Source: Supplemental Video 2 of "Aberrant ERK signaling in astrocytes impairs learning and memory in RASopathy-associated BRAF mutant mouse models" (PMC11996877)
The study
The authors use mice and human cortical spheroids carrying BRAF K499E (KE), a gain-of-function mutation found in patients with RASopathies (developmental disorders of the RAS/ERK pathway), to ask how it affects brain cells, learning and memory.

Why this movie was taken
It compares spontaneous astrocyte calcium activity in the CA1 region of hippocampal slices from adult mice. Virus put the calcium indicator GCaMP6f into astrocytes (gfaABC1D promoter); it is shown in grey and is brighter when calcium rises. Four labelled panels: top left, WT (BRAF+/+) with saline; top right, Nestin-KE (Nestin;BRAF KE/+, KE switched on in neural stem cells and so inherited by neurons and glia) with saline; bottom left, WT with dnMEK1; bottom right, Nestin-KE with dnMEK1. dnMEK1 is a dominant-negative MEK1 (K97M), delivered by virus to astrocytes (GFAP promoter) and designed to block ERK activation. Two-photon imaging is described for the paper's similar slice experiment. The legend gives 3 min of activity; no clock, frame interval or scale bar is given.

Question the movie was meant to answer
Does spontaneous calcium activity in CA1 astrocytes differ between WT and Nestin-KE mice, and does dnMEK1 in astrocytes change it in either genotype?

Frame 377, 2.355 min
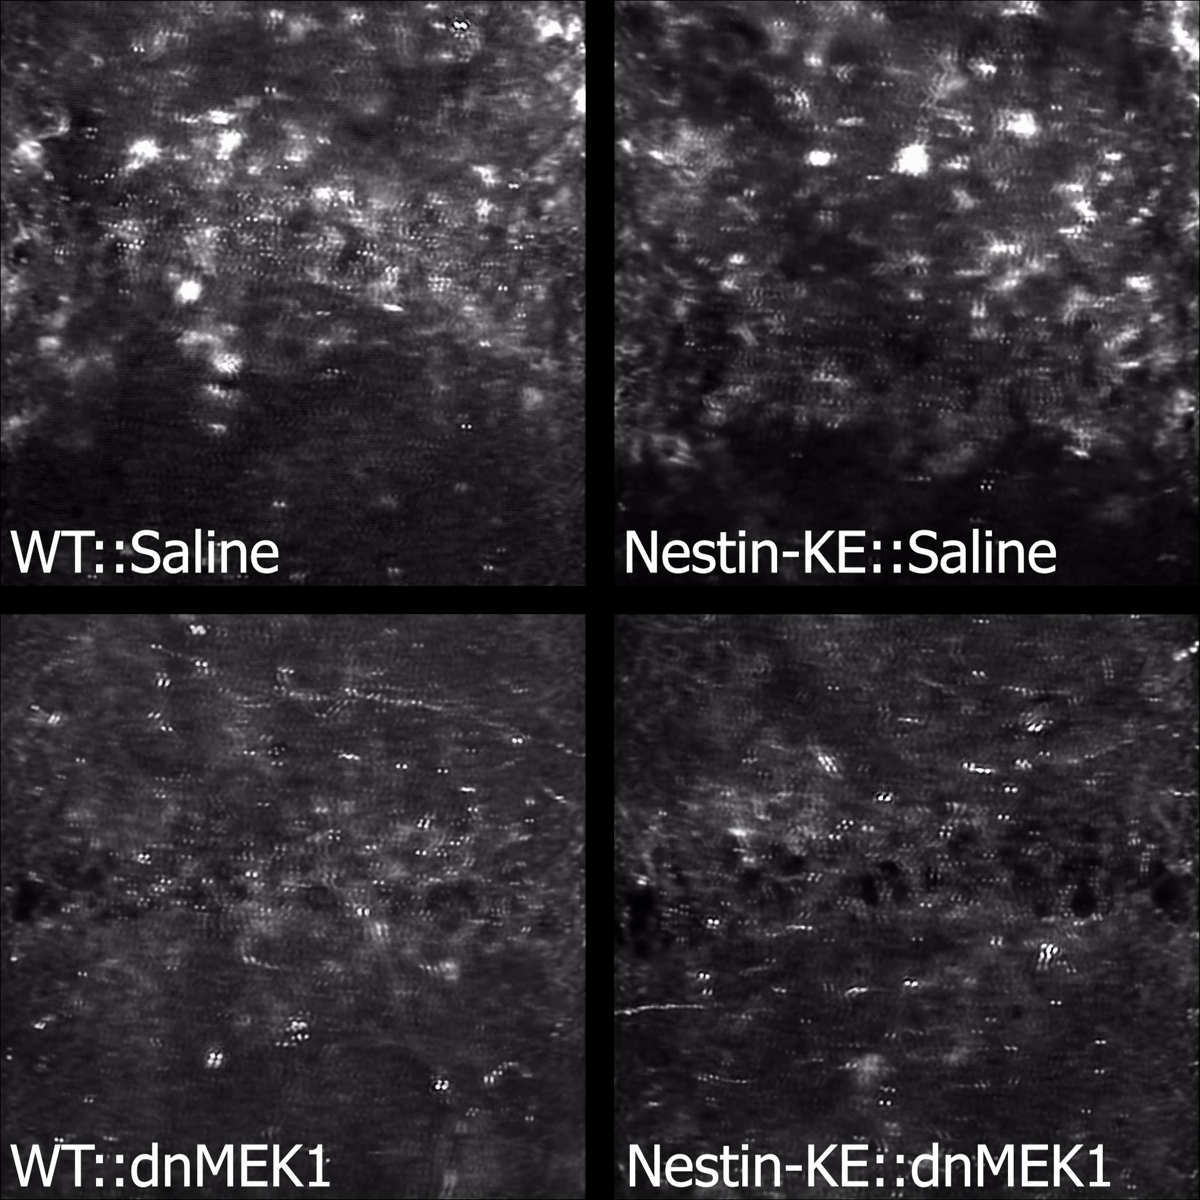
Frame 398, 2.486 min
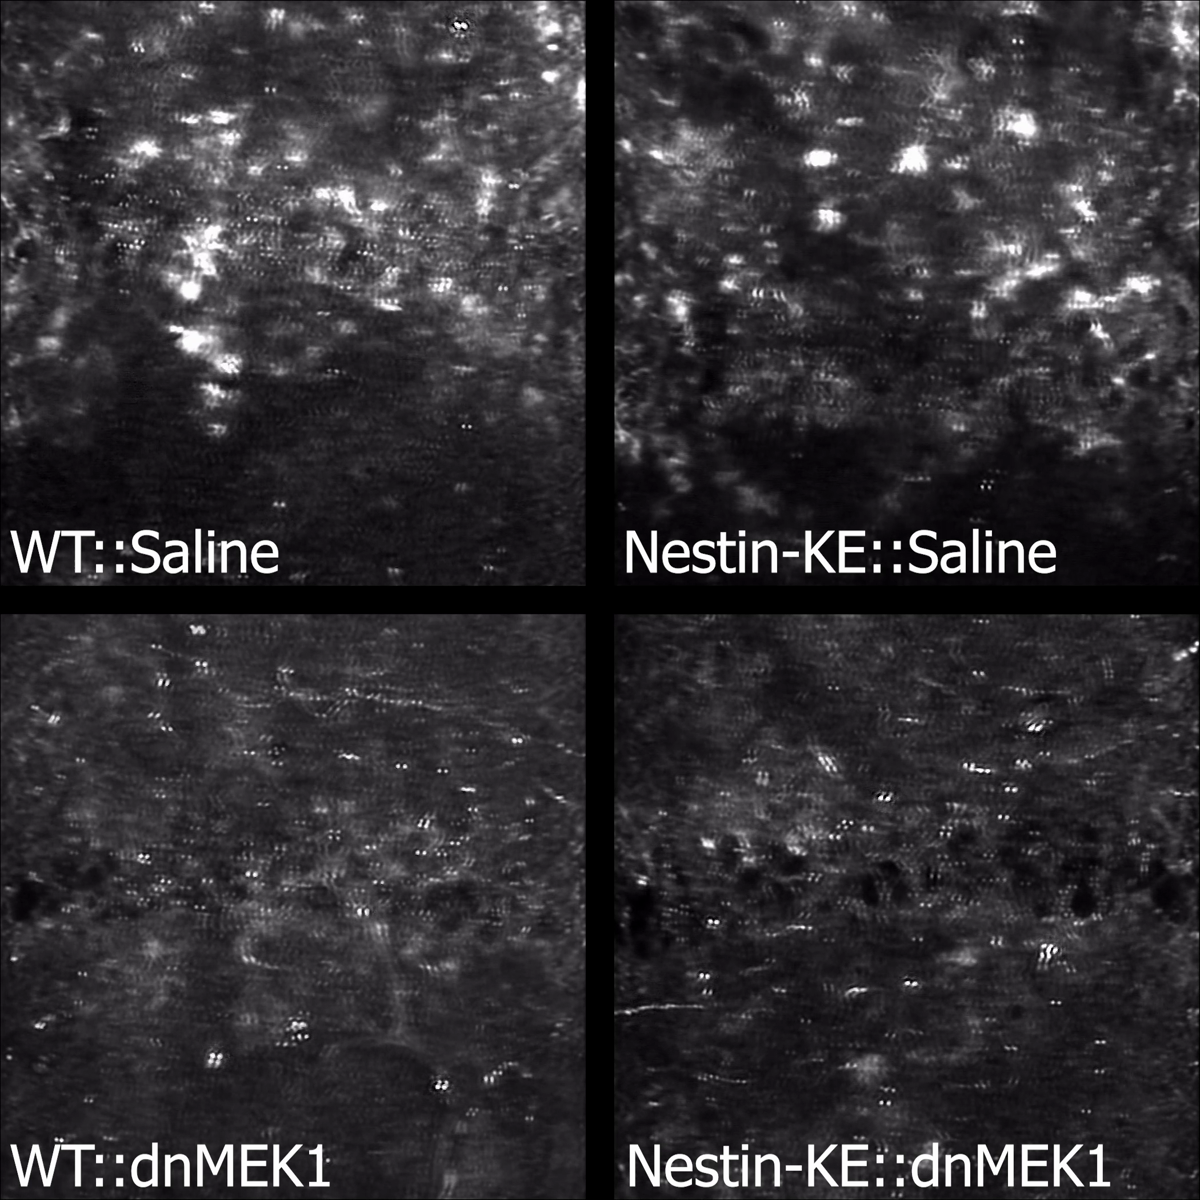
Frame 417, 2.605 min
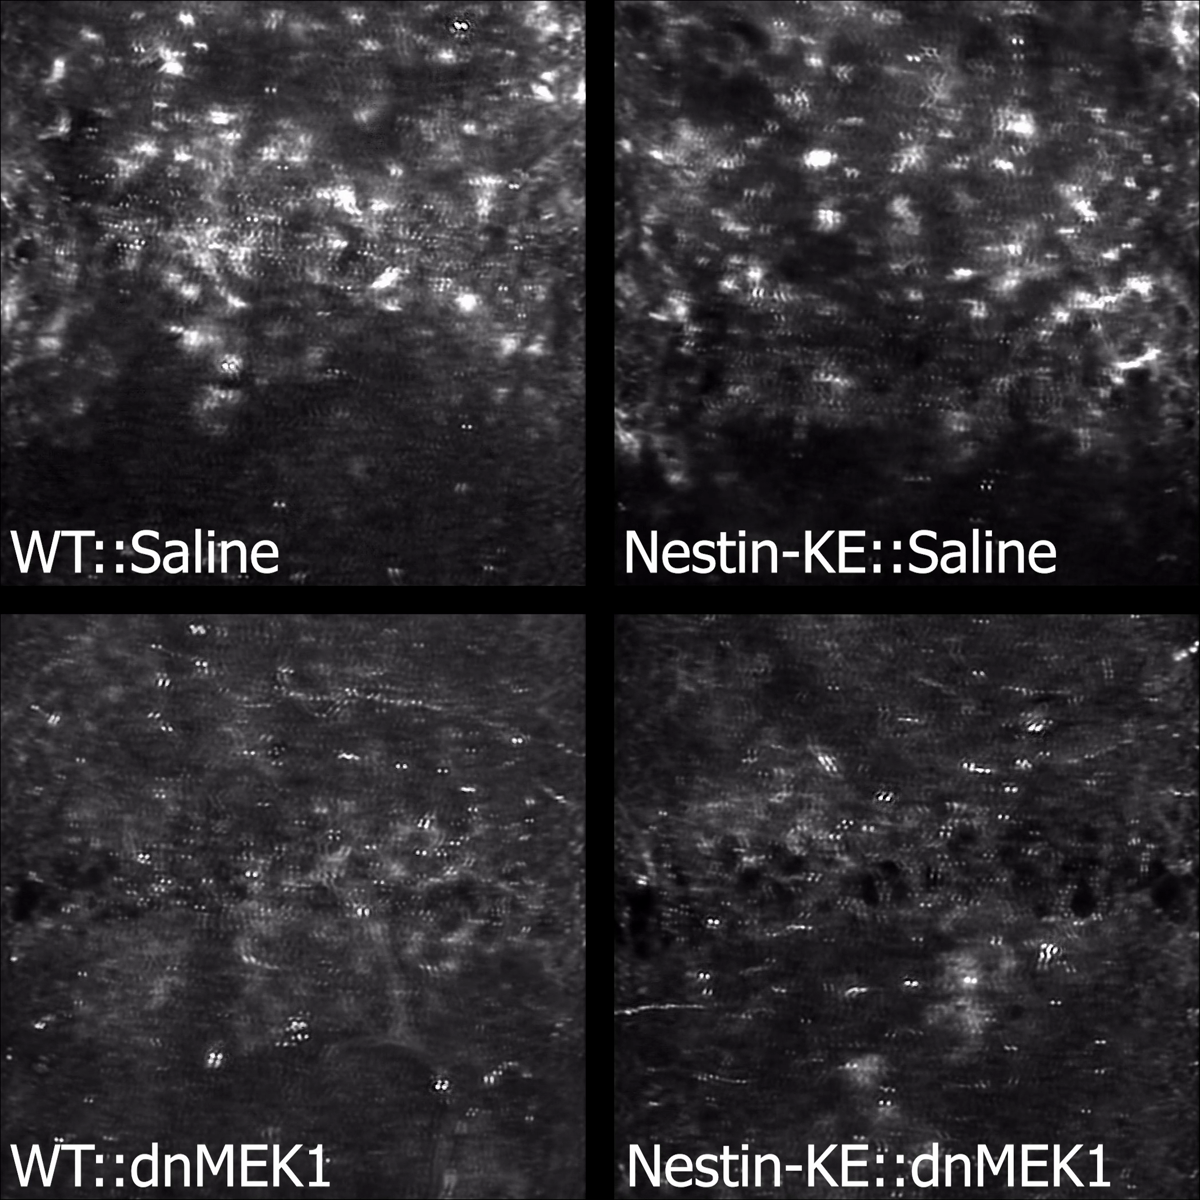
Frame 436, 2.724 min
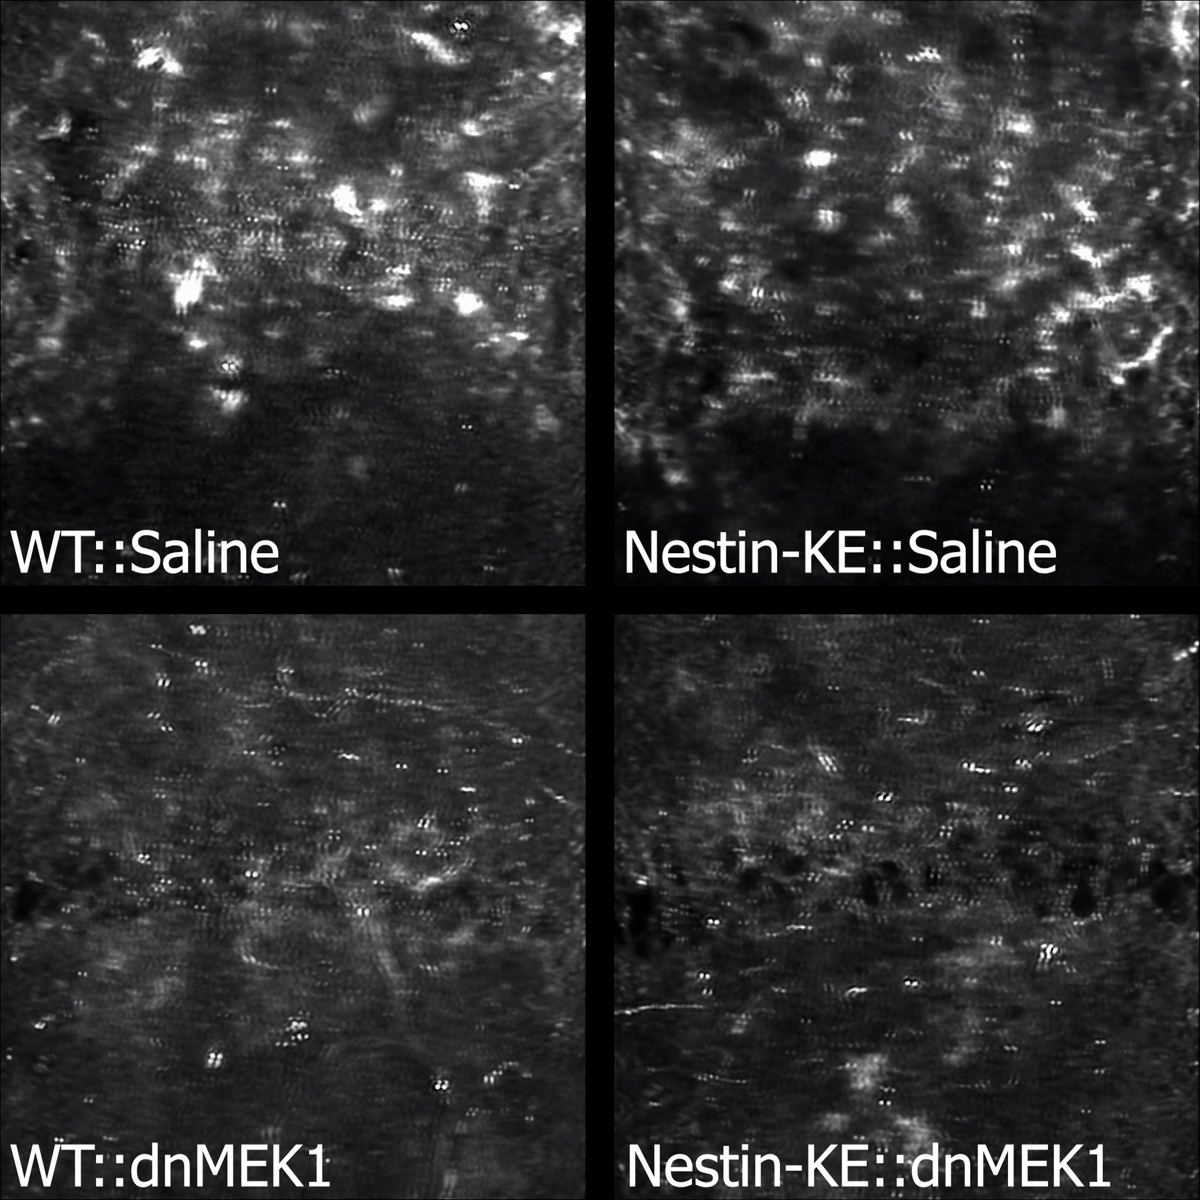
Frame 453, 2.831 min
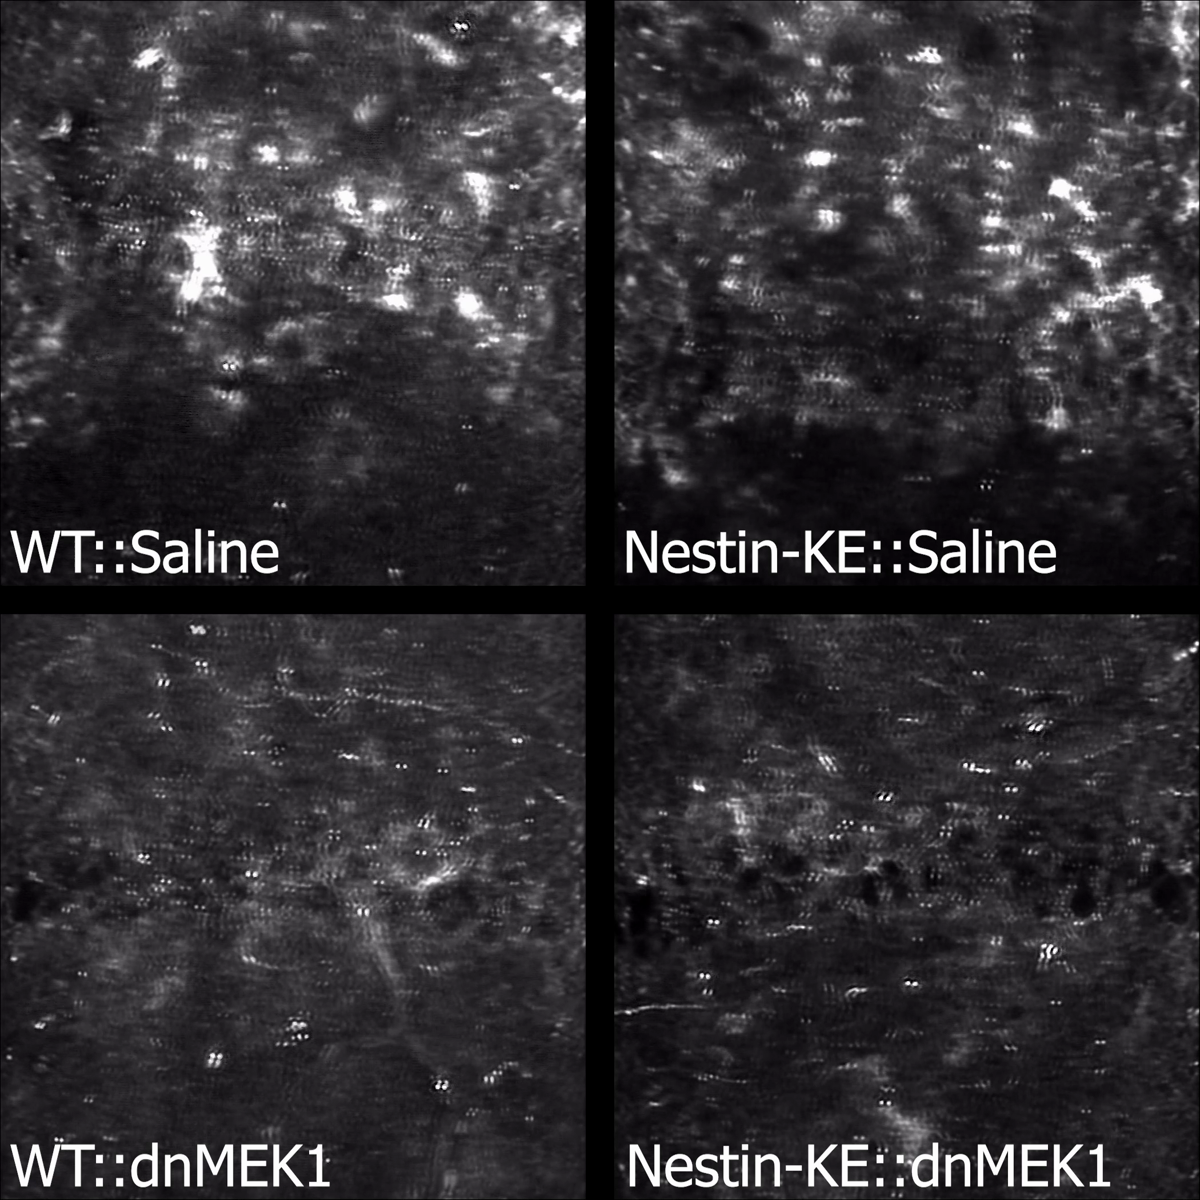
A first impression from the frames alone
A dnMEK1-treated mutant territory fires about every 18-20 s, and each round looks larger. Seen: the upper site rises faintly near 2.31 min, forms a hazy lobed arbor at 2.57-2.66 min, then a stronger spreading event at 2.91-3.00 min. The lower site is lit between these rounds (2.36-2.40, 2.72-2.83 min). The notes treat these as separate events; together they look like a recurrent, growing, partly alternating pair. Inference: a slow pacemaker-like refill-and-release cycle that recruits more of the arbor each time, or reciprocal coupling between two cells. With astrocyte ERK signalling meant to be blocked, this would mean the cycle itself survives and fewer sites enter it. Only three rounds are visible, so the periodicity is tentative.

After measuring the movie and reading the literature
A treated astrocyte flares three times, growing once
In a mutant brain slice given a virus designed to block ERK, one patch about the size of a single astrocyte lit up three times in the last 45 seconds of a three-minute movie; the first flare was small and the next two were larger and similar in area, which looks like ordinary irregular astrocyte calcium activity rather than a clock or two cells taking turns.

An astrocyte in a hippocampal slice normally shows calcium flickers in its fine processes and, less often, a surge across much of its territory. The first reader saw two neighbouring sites in the Nestin-KE, dnMEK1 panel and proposed a growing, roughly 19-second, partly alternating cycle.

What failed first. The alternation is not there: the lower site turns on together with the first upper event, remains lit through the second and fades near 170 s; its correlation with the upper site is not unusually low against time-shifted controls. The decisive test of a rhythm, many cycles in a longer recording, cannot be run, because the movie holds three events and two intervals at one site.

The flares themselves are real. Half-rise times are 136.4, 154.1 and 174.0 s, far above noise, with under 1 pixel of drift and no repeated frames after frame 399. If the field is 290 um, the lit area is about one astrocyte (inference).

Growth is partial. Brightness rises each time, but lit area roughly doubles once and then levels: 3504, 6608, 6784 square pixels; at a matched 4 s after onset, rounds two and three are 6432 and 6208, although summed signal still rises slightly. The third event is cut off by the end of the movie. Earlier small events there, near 25, 69 and 122 s, were irregular, and the rounds begin in different places.

Is such a run unusual? Across twelve panels in three movies, evenly spaced triplets occur at 76 of 192 sites with three or more events, against 97.8 expected when each site simply needs a recovery gap; growing ones at 24 against 21.5. They also appear in WT::saline and Nestin-KE::saline. Against my reading, this one panel has 4 of 12 growing sites versus 1.2 expected, and a plainer null gave an excess of regularity.

I favour ordinary spontaneous activity: a local event, then two that engage most of the arbor, consistent with the known local-to-surge behaviour and a recovery time near 20 s in astrocytes. The mechanism is untested. That dnMEK1 spares a cycle cannot be argued: its presence in these cells is unseen, and lysate p-ERK is only partly lowered (Fig. 6C).

The paper already plots recurrent, unequal transients in this group (Fig. 6E) and reports total area, reduced but not abolished by dnMEK1 (Fig. 6F). I found no mention of growth or rhythm. This is a small, ordinary instance and scores low.

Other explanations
(1) Slow pacemaker/refill oscillator recruiting more arbor each cycle, about 7%. The needed test, many cycles in a longer recording, cannot be run; the movie has 2 intervals. For: gaps 17.7 and 19.9 s, autocorrelation side peak at 18.8 s, r 0.54; 4 of 12 growing sites vs 1.2. Against: no such rhythm before 130 s, changing start sites, area level from round 2 to 3, regularity no more than a recovery gap gives.
(2) Reciprocal coupling of two cells, about 3%. Test run, came out against: co-onset at 135-138 s, plateau through round 2, correlations not low. For: the lower site's local peaks (145, 163 s) fall between upper peaks.
(3) Common drive or slow build-up in the slice (neurons, bath, light), about 15% as a contributor, overlapping the leading account. For: upper and lower sites switch on together; active area rises late in both saline panels here. Against: movies 1 and 3 show no consistent late rise.
(4) Facilitation: a small event promotes a larger one. Among pairs 12-25 s apart the second is larger in 9 of 15 here and 109 of 195 overall: a slight, unproven lean.
(5) Artefact (drift, bleaching, duplicates, display), under 3%. Bleaching is strong (block-mean 50 to 34) but two baseline corrections agree.
(6) Cells without dnMEK1: not testable. Group p-ERK falls only from about 2.2 to 1.8 of control in whole-hippocampus lysate (Fig. 6C), which the authors say can underestimate the astrocyte effect.

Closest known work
Nearest: PMC11649242 (opened, passages): astrocyte signals stay local until more than about 23% of the arbor is active, then surge through the cell, needing IP3R2. Same: small local versus territory-wide event. Differs: cortex in vivo, evoked, no rhythm.
PMC11089000 (opened, passages): mouse CA1 events start in distal processes and sometimes spread inward, less so after recent activity. Same: region, process-first spread. Differs: awake mice; here a larger event follows a smaller one.
PMC2917103 (opened, passages): spontaneous astrocyte spikes have random intervals plus a roughly 20 s recovery time. Same: why gaps near 20 s can look regular. Differs: cultured cells and model.
PMC3893197 (opened, passages): TTX-resistant, IP3-receptor-dependent slow oscillations in striatal slices. Differs: region, slower.
PMC387267 (opened, passages): rat cortex in vivo, spikes and plateaus.
PMC6277884 (abstract snippet only): hippocampal astrocyte oscillations in epileptic rats.
Left as new: only that one such local-then-wide sequence is seen in this genotype and treatment.

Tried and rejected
Drift (under 1 px); duplicates (17, none after frame 399); bleaching as cause of growth (two baselines agree); alternation (no support; long lags on 40-50 s of data not trusted); pacemaker regularity (not above a recovery-gap null; above a plain random null); pairwise growth (109 of 195 pairs, slight). Late rise in all recordings: not consistent, not claimed. A check returned no output and was redone as checks. The triplet search flags the upper site by an earlier triplet (0, 68, 138 s), so it does not independently single out 138/158/180 s. Movie 3 has 289 near-repeated frame steps, so its negative is weak.

